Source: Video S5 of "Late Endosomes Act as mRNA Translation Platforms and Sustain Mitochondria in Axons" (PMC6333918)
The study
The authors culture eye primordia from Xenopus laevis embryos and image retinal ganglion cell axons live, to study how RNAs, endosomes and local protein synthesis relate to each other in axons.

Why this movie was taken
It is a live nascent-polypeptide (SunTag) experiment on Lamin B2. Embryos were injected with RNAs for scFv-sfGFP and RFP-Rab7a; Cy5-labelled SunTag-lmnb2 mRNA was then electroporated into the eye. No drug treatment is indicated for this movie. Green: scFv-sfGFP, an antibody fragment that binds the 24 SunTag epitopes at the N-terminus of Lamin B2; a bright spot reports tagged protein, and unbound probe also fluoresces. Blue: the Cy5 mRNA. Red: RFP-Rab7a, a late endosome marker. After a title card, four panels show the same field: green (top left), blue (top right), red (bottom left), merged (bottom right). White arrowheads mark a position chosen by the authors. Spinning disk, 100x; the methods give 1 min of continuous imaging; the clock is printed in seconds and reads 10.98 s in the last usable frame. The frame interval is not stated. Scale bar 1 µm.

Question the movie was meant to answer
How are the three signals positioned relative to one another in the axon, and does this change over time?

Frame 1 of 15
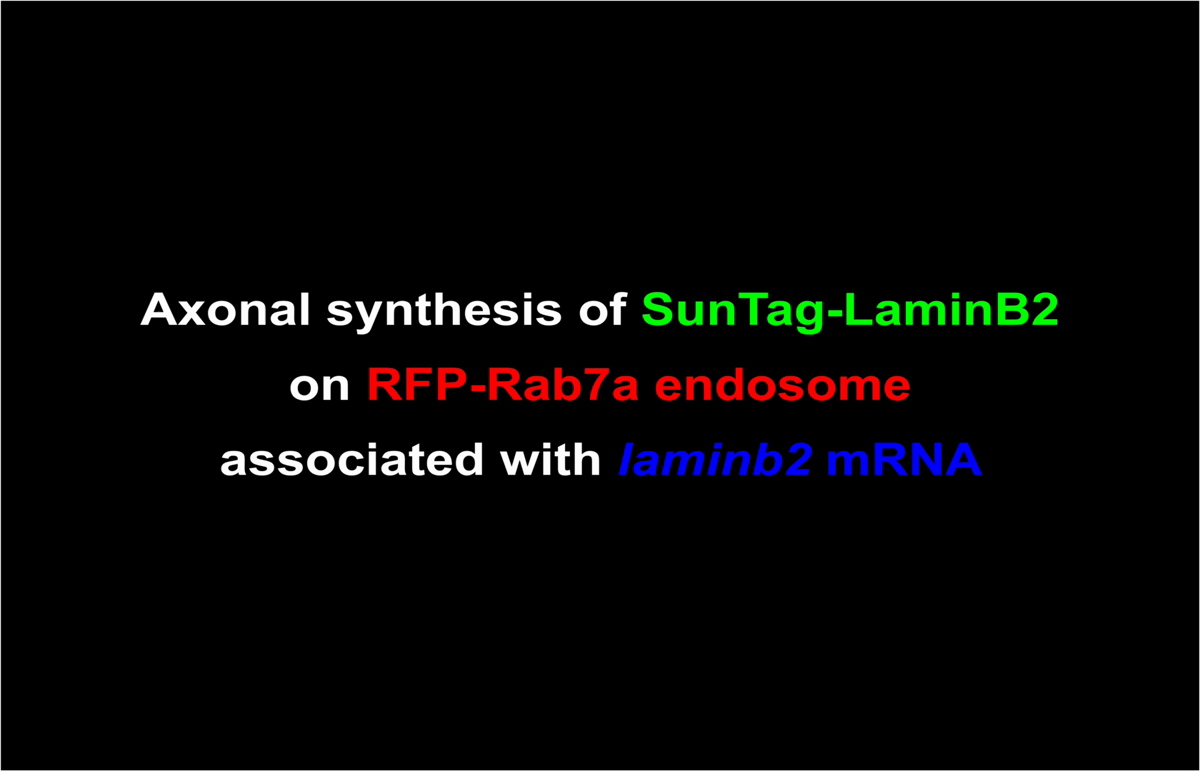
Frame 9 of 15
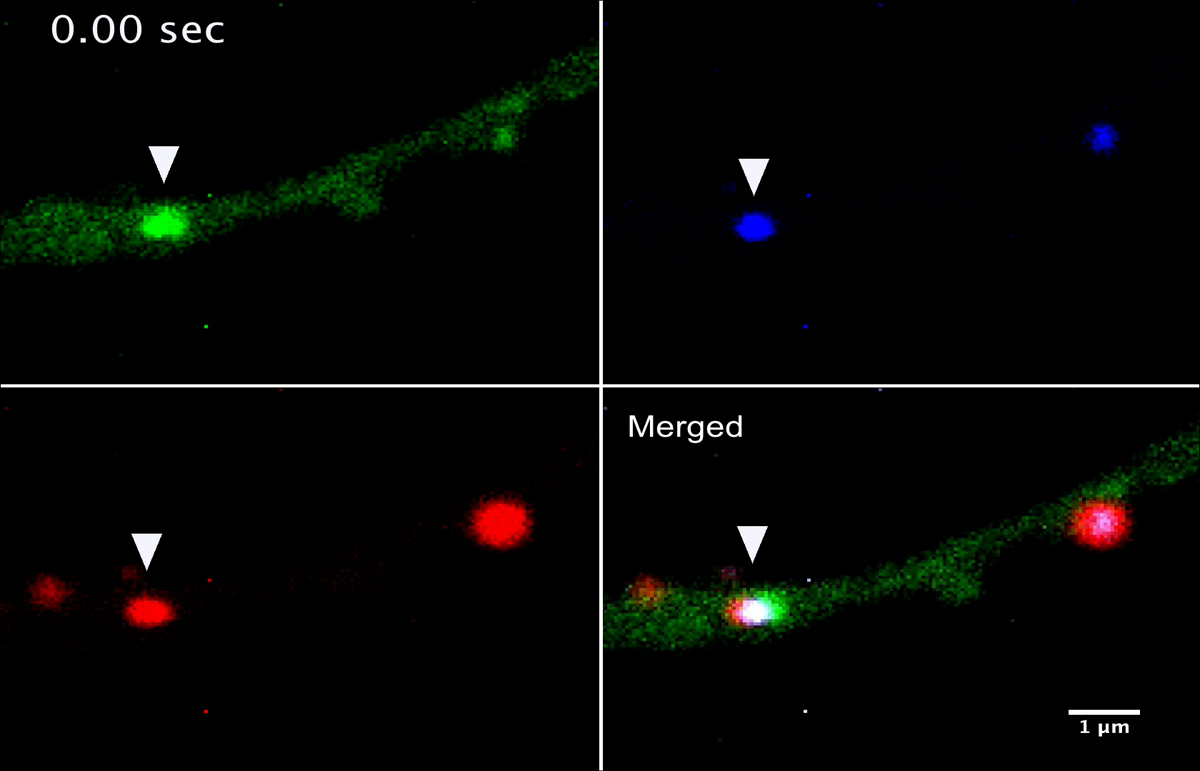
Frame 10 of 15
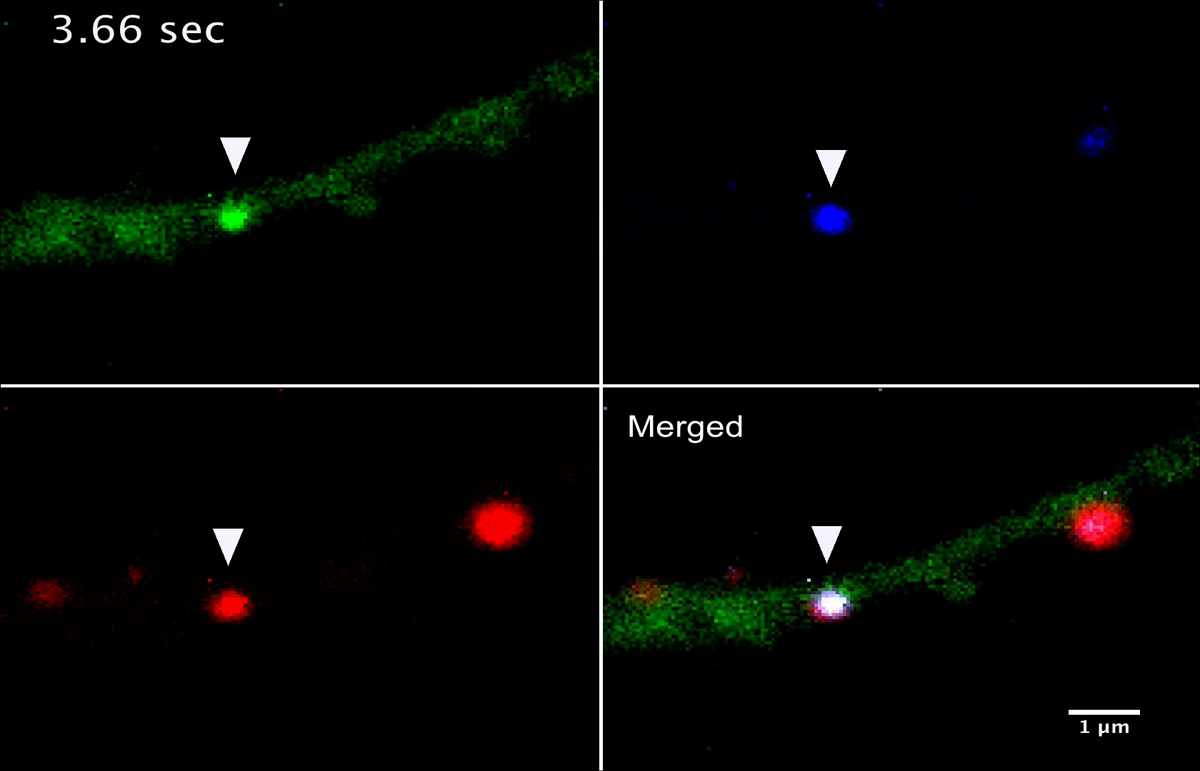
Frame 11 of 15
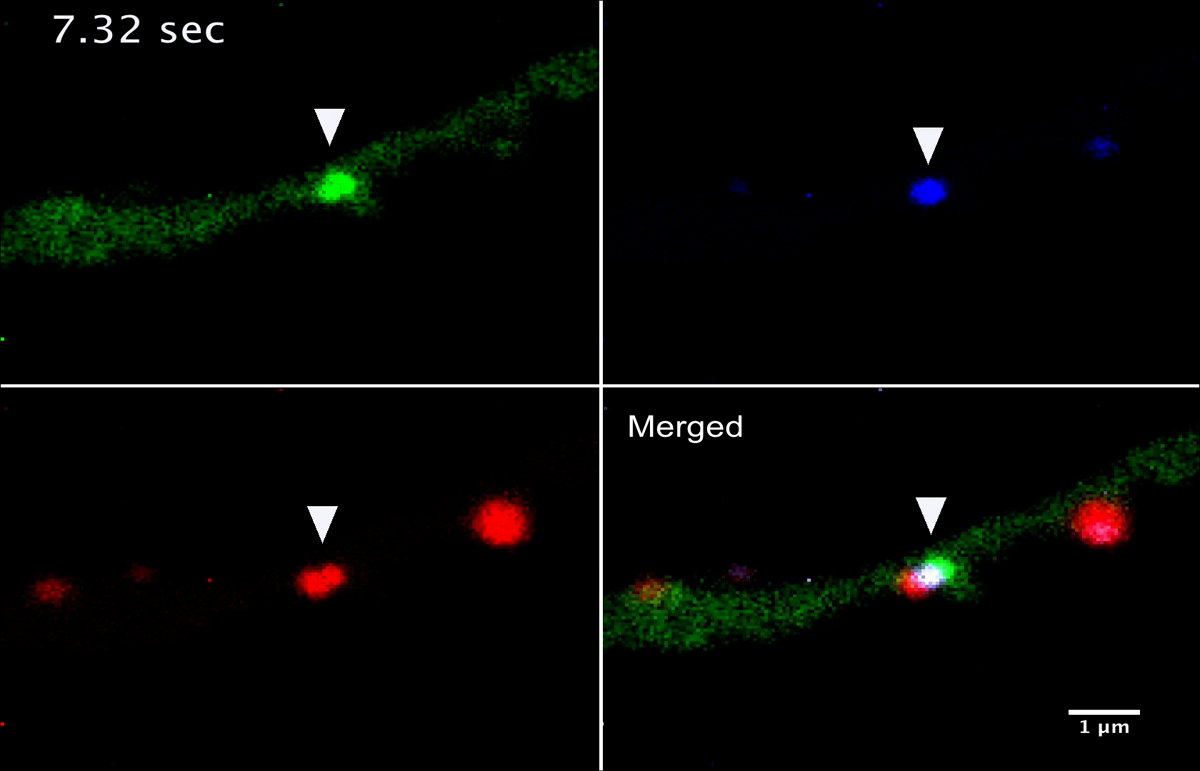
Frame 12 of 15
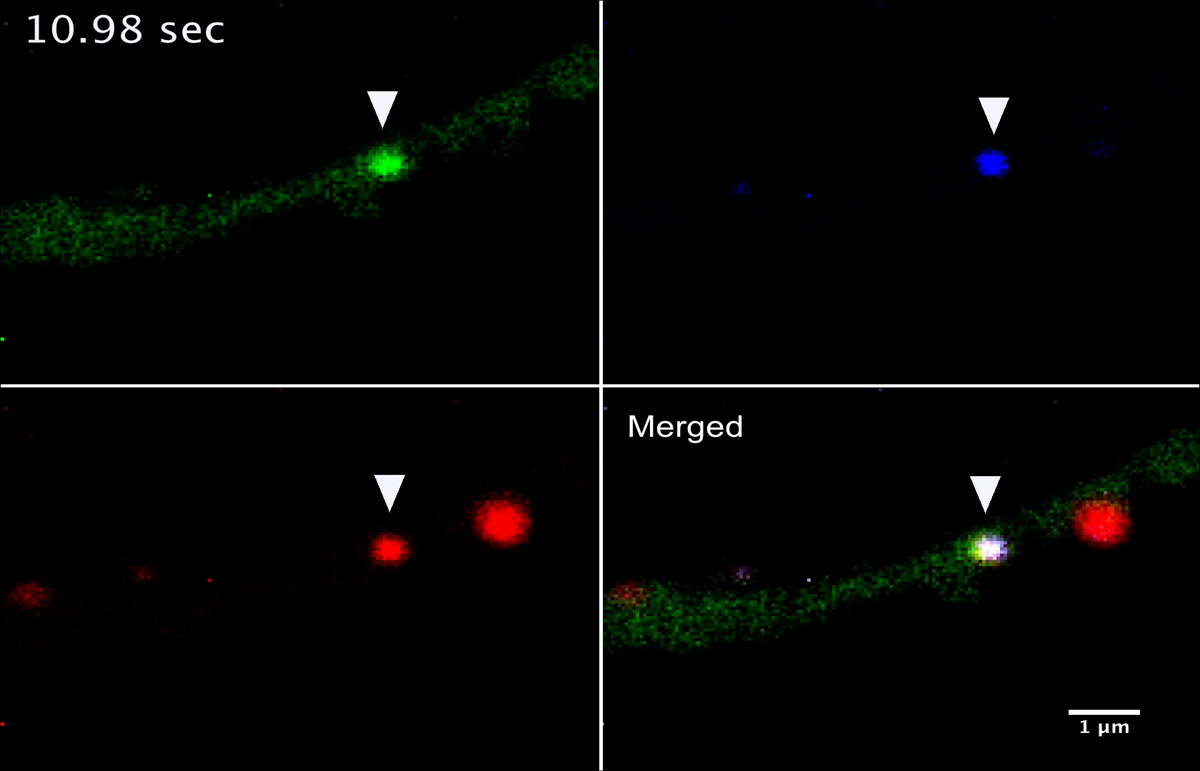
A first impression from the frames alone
Lmnb2 mRNA, SunTag-Lamin B2 and a late endosome travel as one unit for over 3 µm. The frames show all three signals advancing about 1.1, 1.3-1.5 and 0.8-1.1 µm in successive 3.66 s intervals, while the larger, dim and small endosomes barely move. Shared displacement is much stronger evidence for a physical link than overlap at one time. The average of about 0.3 µm/s fits motor transport (established range; the motor itself is not seen). I infer that a translating polysome may be carried without being shed, but retained finished tagged protein would look the same.

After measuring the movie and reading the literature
Messenger RNA, its protein and endosome travel together
In one frog eye nerve fibre, one RNA spot, the tagged protein it encodes and one small late endosome move together for about 5 µm in 22 seconds; brief gaps between the colours look like the camera recording them one after another, and the movie cannot show that protein was being made on the way.

Two tests that this finding needs, simultaneous imaging and a drug given during a run, do not exist in these movies. What can be said concerns one endosome.

That small late endosome carries two other signals along a retinal axon: Cy5-labelled lmnb2 mRNA and the SunTag spot that reports tagged Lamin B2. From frame 9 to 12 the three travel 3.5, 3.5 and 3.2 µm at about 0.3 µm/s, while a large Rab7a endosome ahead stays put. The first reader's distances are right. Three further intact frames, to 21.96 s, extend the run to 5.1-5.5 µm.

Those frames at first seem to break the unit. At 14.64 s red, blue and green are strung out along the axon, 0.77 µm end to end; by 21.96 s they overlap again. The simplest account is the camera. If each cycle records red, then blue, then green, the 21 positions join into one nearly one-way path, whereas every other order makes the object jump backwards repeatedly. Red had not moved since the previous frame, and the blue spot is smeared along the track. The Methods do not state the order, the order was chosen after seeing the data, and a similar test in mmc2 was inconclusive (p 0.26). Offsets of up to 0.2 µm also occur on the stationary endosome, so only the larger gaps count. A brief real excursion is not excluded.

Red bleed-through is unlikely: the large endosome stays bright red while its blue and green fade. Physical co-transport is well supported, for 1 of 1 endosome.

Translation in transit is untested. Across axons, puromycin cuts the share of lmnb2 mRNA carrying SunTag signal while mRNA stays on endosomes (Fig 4G-I), which favours nascent chains as the source of the spot. But 22 s cannot distinguish elongating ribosomes from stalled ones, or from finished Lamin B2 kept on the membrane.

None of the other four movies carries these probes. In mmc2 a ribosomal protein travels with a Rab7a endosome, while RNA or RNA-binding protein granules are also seen apart from endosomes.

The run is already printed: Figure 4F shows the same object at 0 and 10.98 s. The paper speaks of colocalization and, in the passages read, gives no travel distance or claim about translating on the move. Motored translating mRNAs are reported in dendrites (PMC6610143) and mitotic cells (PMC7921559). What remains is a plausible, untested combination.

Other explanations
(1) Finished tagged Lamin B2 held on the endosome, perhaps through its farnesylated tail (general knowledge), moving with co-bound mRNA: 0.3. For: same picture. Against: population loss with 1 h puromycin, though that also stops new finished protein.
(2) mRNA and protein inside the endosome, or broad-spectrum autofluorescence of a lysosome-like body: 0.1. For: all three colours in one bright body, and big-endosome blue and green fade together. Against: in the travelling spot blue falls faster than green (27% versus 41% left by frame 13; 16% versus 20% by frame 15) and red less (39% by frame 15). Weak evidence, because frames 9-12 clip.
(3) Red bleed-through into blue or green: 0.03. Against: the big endosome stays bright red as blue and green vanish.
(4) Real separation, with protein running ahead of the endosome in frame 13 and rejoining: 0.1. For: 0.77 µm gap, and centres differ by up to about 0.2 µm even on the stationary endosome, so offset signals on one organelle are possible. Against: red had not moved since frame 12 (0.07 µm), and one ordered trajectory explains the large gaps without backtracking. Only simultaneous imaging can exclude it.
(5) Free probe filling a swelling that passes along: 0.03. The spot stays well above axon background in the thin stretch.
(6) Stage drift: excluded by the stationary big endosome.

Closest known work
Nearest: PMC6333918 (opened, source): same run in Fig 4F and Video S5; no travel measurement or claim of translating on the move in the passages read.
Nearest elsewhere: PMC6610143 (opened): translating KDM5B reporter mRNAs are motored up to 8 µm in neuronal dendrites with nascent-chain signal kept, taken to mean translation is not repressed in transit, and it credits earlier work with the same idea; differs in dendrites and no endosome marker in the passages read.
PMC7921559 (opened): puromycin-sensitive SunTag-ASPM polysomes move at 0.25-1.5 µm/s to centrosomes; differs in cell type and no endosome.
PMC13601600 (opened): SunTag-LC3B on Rab5 endosomes in the same frog axons, with puromycin and harringtonine controls; no significant transport role found.
PMC12852828 (opened): review of mRNA and ribosome hitchhiking on endosomes, including endosome-coupled septin mRNA translation in fungal hyphae.
PMC6890474 and PMC11156585 (abstracts only): RNA granules hitchhike on axonal lysosomes.
Left as new: only the measured travel and the exposure-lag explanation of the gaps, for one endosome.

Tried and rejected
Real separation of the protein from the endosome in frame 13: rejected as the leading reading because one exposure order gives a single path without backtracking, but not excluded. Panel misalignment: fixed offsets measured and removed. Bleed-through and drift: rejected with the big endosome as control. Exposure lag in mmc2: inconclusive. Tracking failed in several frames; offset against next step gave rho 0.29, p 0.26, and against previous step rho 0.16, p 0.54. By eye green leads red in both directions of motion in frames 106 and 108, and red-before-green gave the shorter path, 21.5 versus 26.9 µm. Blue falls sharply between frames 12 and 13; clipping, blur, bleaching and focus cannot be separated, so no release of mRNA is claimed. Small red-blue offsets on the stationary endosome mean that gaps of about 0.2 µm or less are not interpreted.

